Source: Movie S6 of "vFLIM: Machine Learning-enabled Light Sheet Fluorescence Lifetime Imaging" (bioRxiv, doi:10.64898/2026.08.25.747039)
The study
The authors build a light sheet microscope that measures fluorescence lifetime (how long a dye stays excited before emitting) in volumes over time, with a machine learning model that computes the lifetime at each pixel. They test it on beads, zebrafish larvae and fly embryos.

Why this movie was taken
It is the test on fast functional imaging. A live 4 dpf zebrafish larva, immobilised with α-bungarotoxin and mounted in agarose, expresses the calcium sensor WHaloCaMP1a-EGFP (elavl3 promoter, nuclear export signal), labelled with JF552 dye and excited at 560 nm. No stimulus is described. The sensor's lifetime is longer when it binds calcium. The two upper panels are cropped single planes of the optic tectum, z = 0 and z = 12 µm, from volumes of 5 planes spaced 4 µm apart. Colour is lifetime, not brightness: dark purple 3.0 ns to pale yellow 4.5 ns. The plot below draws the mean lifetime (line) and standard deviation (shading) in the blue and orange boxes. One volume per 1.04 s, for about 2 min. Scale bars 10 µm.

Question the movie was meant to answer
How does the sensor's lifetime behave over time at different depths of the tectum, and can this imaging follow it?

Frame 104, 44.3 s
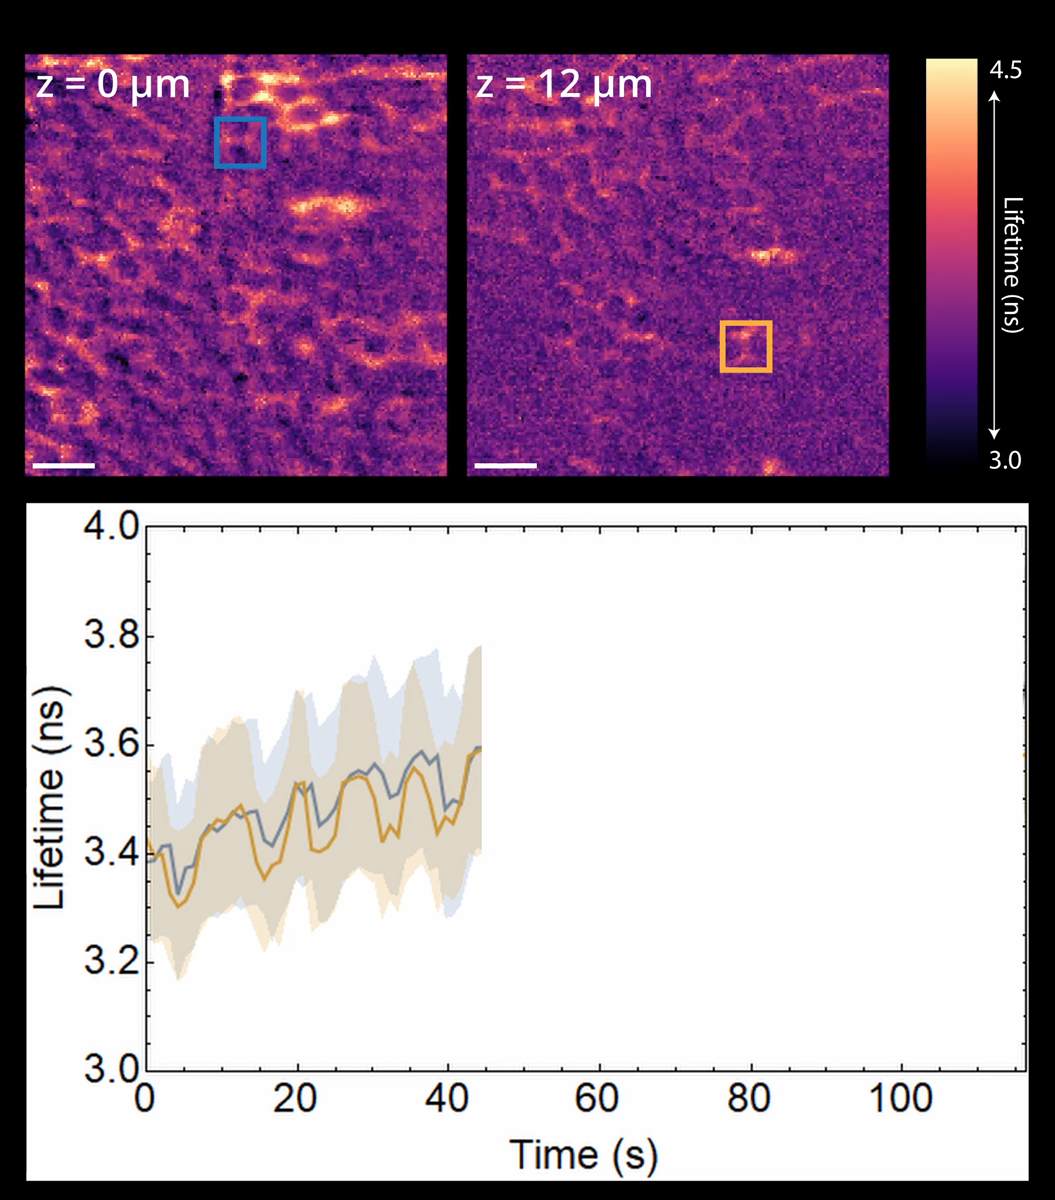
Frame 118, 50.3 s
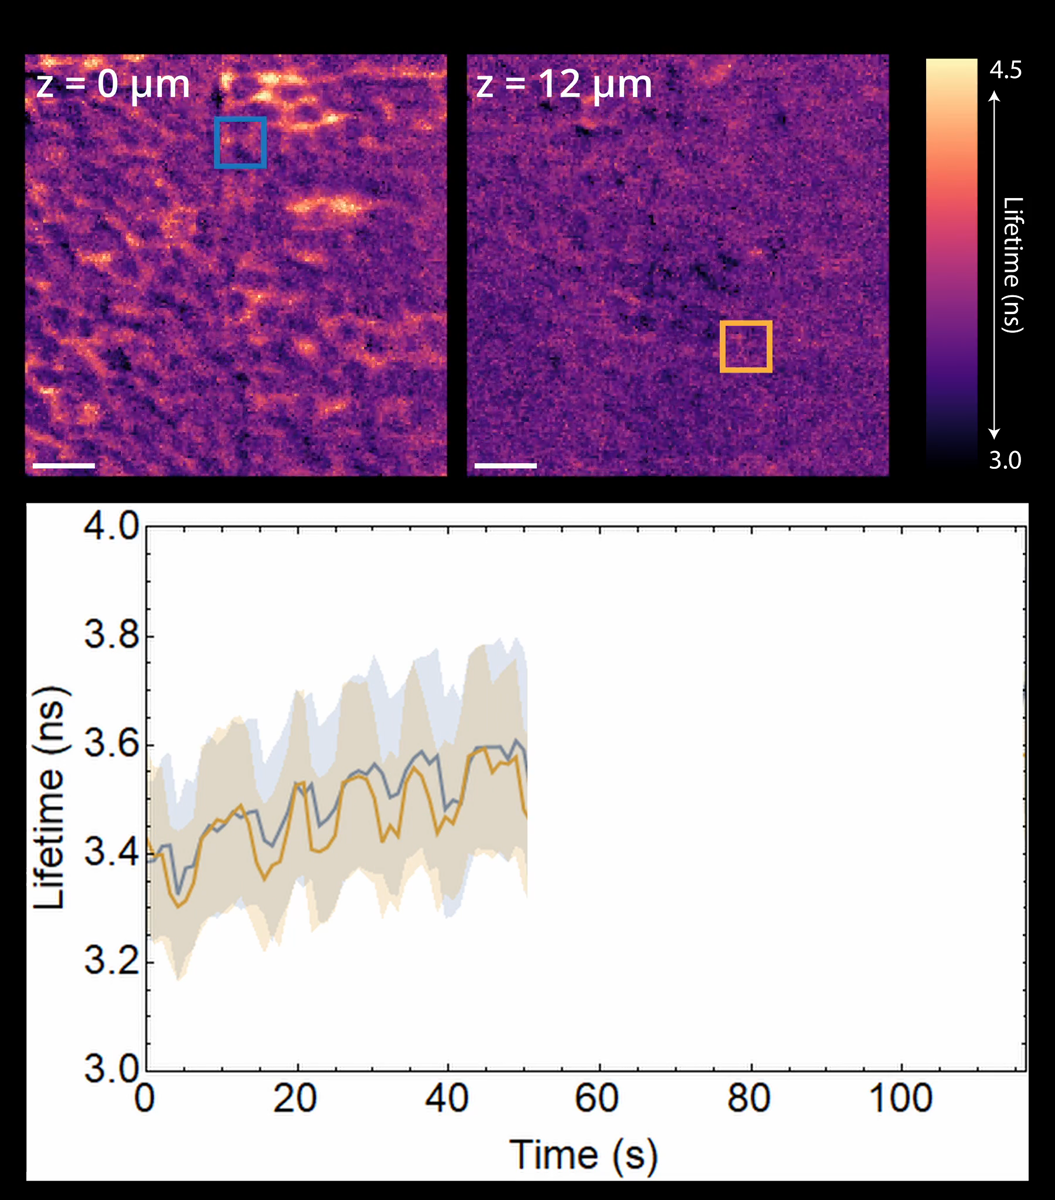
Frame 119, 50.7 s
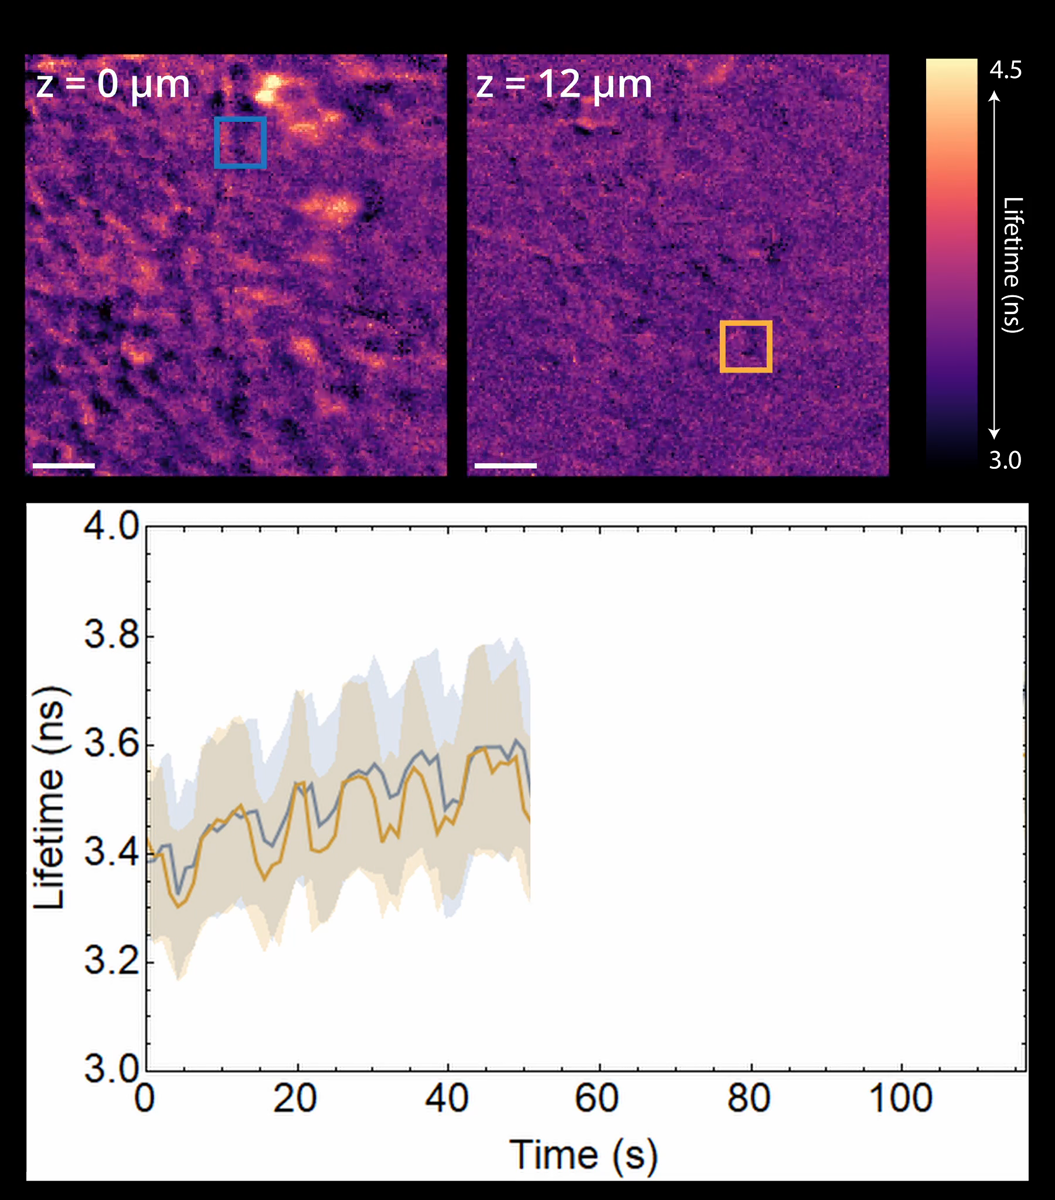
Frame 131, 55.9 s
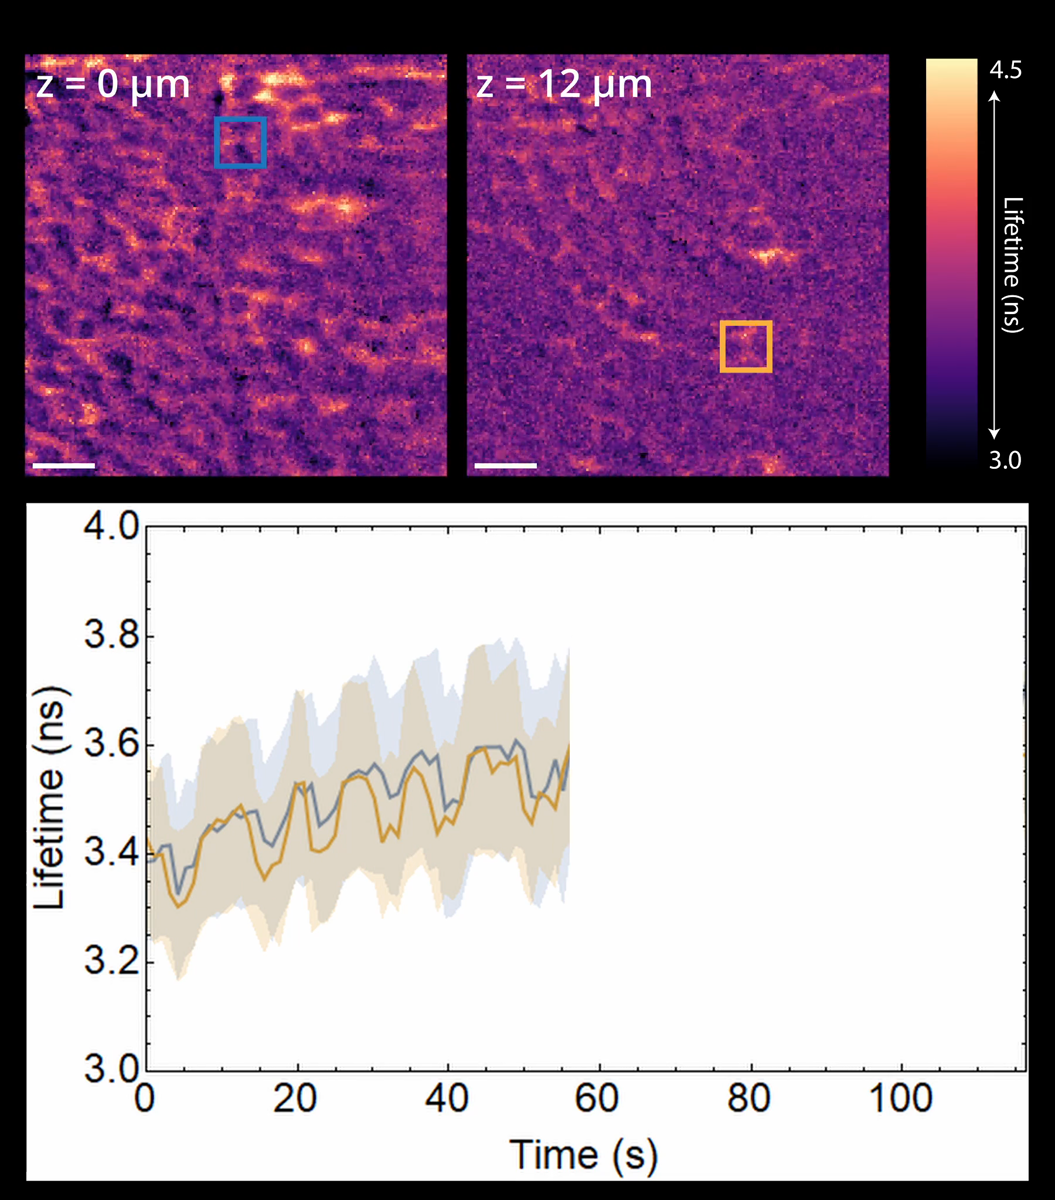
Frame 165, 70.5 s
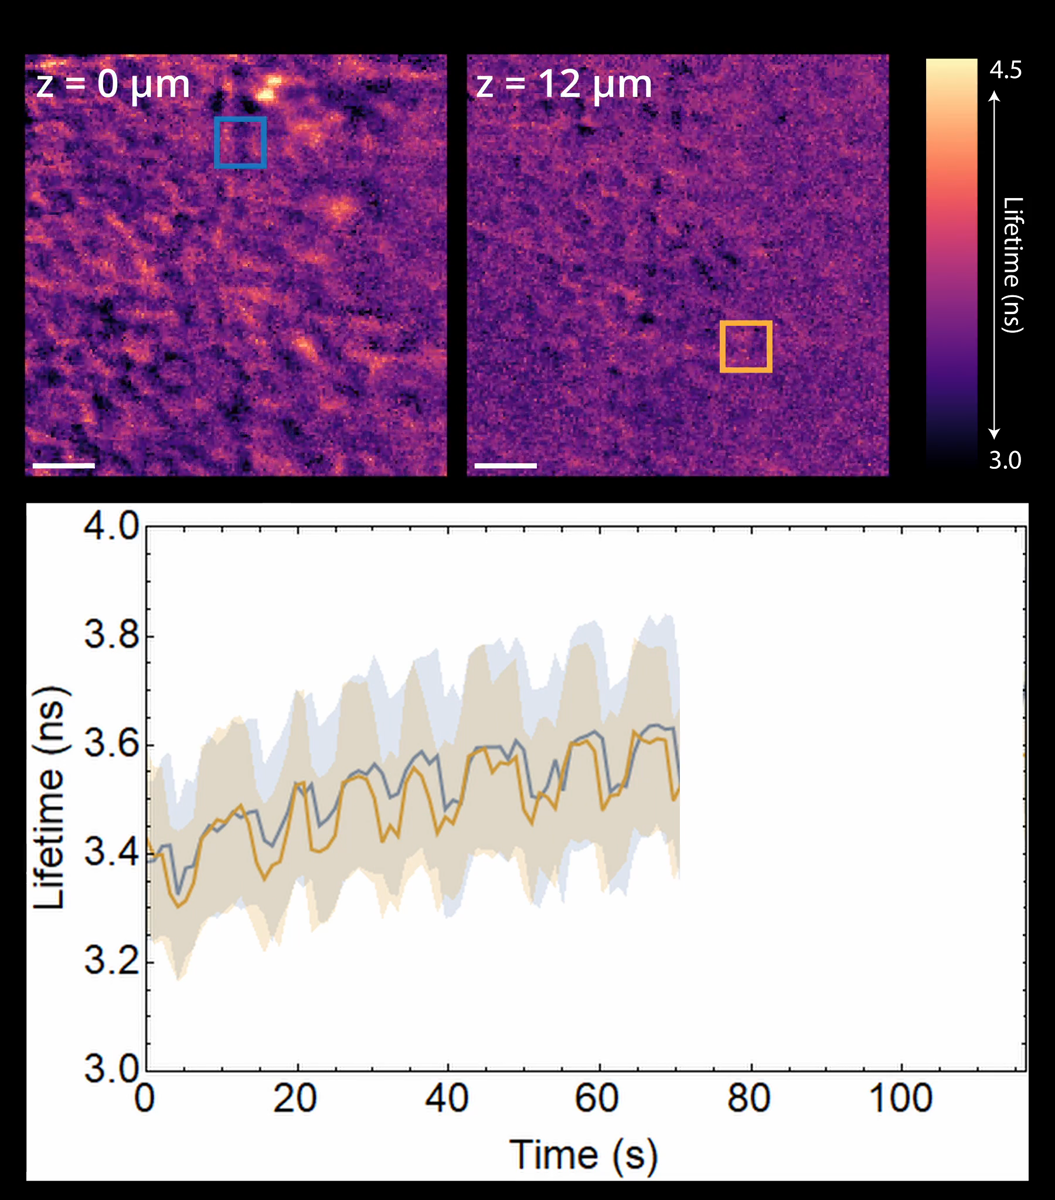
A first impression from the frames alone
One soma-sized group of outlines lengthens steadily for over 80 s and ends among the longest-lifetime objects in the plane. Seen: the rosette is faint at 29.6 s, clear by 44.3-49.4 s, stronger at 74-76 s and among the longest-lifetime structures at 98, 105.3 and 116 s. It disappears in each displacement and returns at the same place, longer than before. Its rise looks larger than that of the surrounding mesh. Known: firing transients in tectal cell bodies normally decay within seconds, so a near-monotonic rise over a minute is not ordinary spiking. Inference: possible causes are slow calcium loading in one stressed or light-damaged cell, a neuron or progenitor with slow calcium elevation, or axial creep bringing a sensor-rich object into focus. It is the best candidate in the movie for a cell-specific slow calcium change, because the shared drift alone would not single it out.

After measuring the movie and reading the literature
One patch lengthens, but image drift is likely
In a two-minute film of one zebrafish brain, one cell-sized patch of a calcium-sensor signal climbs more than its neighbours, but the tissue is sliding at the same time and the neighbouring depths are not shown, so the film cannot tell a real calcium rise in that cell from a changing slice through it.

The tests that would settle this cannot be run. The movie shows z=0 and 12 µm only, with no intensity and no calcium-insensitive control. What follows concerns one patch in one plane of one fish.

The patch is real. In the tectal cell-body mesh, a group of outlines about 5-6 µm across, below and left of the blue box, rises from 3.49 to 4.00 ns between about 10 and 108 s, while its surround rises from 3.43 to 3.62 ns. Part of the rise is thus shared; the local excess grows from 0.06 to 0.39 ns, with a rest at about 43-69 s. When the plane is displaced, the patch is gone and does not rise.

It does not return to quite the same place. It slides about 1.2 µm with the plane, and the z=12 plane slides about as far the same way, so the tissue creeps as a body. After lateral correction the excess still rises from about 0.12 to 0.40 ns. It is then the largest gainer among 85 lattice sites, although a free search finds a second site gaining equally and 2 of 85 sites falling as steeply.

The reader argued that shared drift would not single this patch out. The evidence is mixed. The main slow change of the rest of the plane, patch excluded, follows the patch at r=0.95 and leaves no trend; because any two trends agree, the more telling figure is r=0.50 within plateaus. Late images of the rest of the plane resemble early ones minus the displaced section, as expected if the plane creeps away from it. The patch changes from a ring to a filled body, as a changing slice would.

Against this, the creep model predicts only 0.149 of the patch's late 0.243. The residual, 2.2 SD, is below the 3.5 SD reached elsewhere. The two states also grow less alike with time, 0.70 to 0.51, which pure creep does not explain, and the patch partly keeps its pattern.

I favour section change through creep at about 55%, with lateral movement shown and axial movement inferred. A single cell loading calcium has about 20%, uneven photophysics about 15%. Cause is untested in each.

Figure 6 contains the patch at 48.9 and 58.2 s, unmarked, and plots only the shared rise; the text read attributes the pulses to calcium, and the full supplement adds no control. Axial motion imitating activity is already known (PMC7318612). Nothing new is established; a slow single-cell claim would need 3D registration and a control.

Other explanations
1. Cell-specific slow calcium loading, about 20%. FOR: excess survives lateral correction; top of 85 sites; object partly retained; sensor lifetime does lengthen with calcium. No rise in the down state is neutral, since another section is sampled. AGAINST: one patch chosen post hoc; shares its course with the plane; not the largest residual after the plane-wide model. Cause (stress, light damage, progenitor) is untested.
2. Slow photophysical change, bleaching or loss of a shorter-lifetime background, locally uneven, about 15%. FOR: z=0 mean rises 3.40 to about 3.65 ns and z=12 3.43 to 3.55 ns; up-down differences grow. AGAINST: some sites fall steeply; a plane-wide gain alone predicts only 0.104 of the late 0.243. No intensity, so untested.
3. Motion bias during the gate sweep, about 5%. FOR: bright-dark pairs and a dark patch growing beside the rosette. AGAINST: slow drift in one exposure is tiny; raw gates not available.
4. Noise, fixed-ROI drift or colour-map error, under 5%: the rise survives registration.

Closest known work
PMC7318612 (opened), nearest to the favoured explanation: axial shifts of a few microns in mouse two-photon imaging make one ROI gain and another lose signal over 60 s without it being established activity. Same: section change imitates signal change. Differs: mouse, intensity, locomotion-linked.
PMC11466818 (opened), nearest to the biology: original WHaloCaMP1a paper, lifetime imaging of spontaneous forebrain activity in the same zebrafish line, one frame per second. Differs: region and confocal instrument, and its lifetime calibration is for JF669. No minute-long single-cell rise in the passages read.
PMC6927941 (search abstract only): spontaneous neuronal calcium events of up to about 300 s in striatum.
PMC11503488 (opened): rhodamine phototoxicity; no such calcium rise in passages returned.
Left as new: nothing established; only an unexplained residual in one patch.

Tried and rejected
Within- versus between-plateau slope: -0.07 ± 0.24 versus 0.26 ns per 100 s, too noisy to decide. Rosette template sought in the down state within about 12 px: best 0.43-0.52, at or near the search edge, no convincing match. Fixed-ROI slope: overstates the rise (0.30 vs 0.26). Gain-only model: predicts 0.104 of 0.243. RGB colour inversion: large residuals, replaced by luminance. Slow-change versus early-jump map correlation 0.35: not relied on, because contrast growth could produce it; the regression in a check includes the early up image.

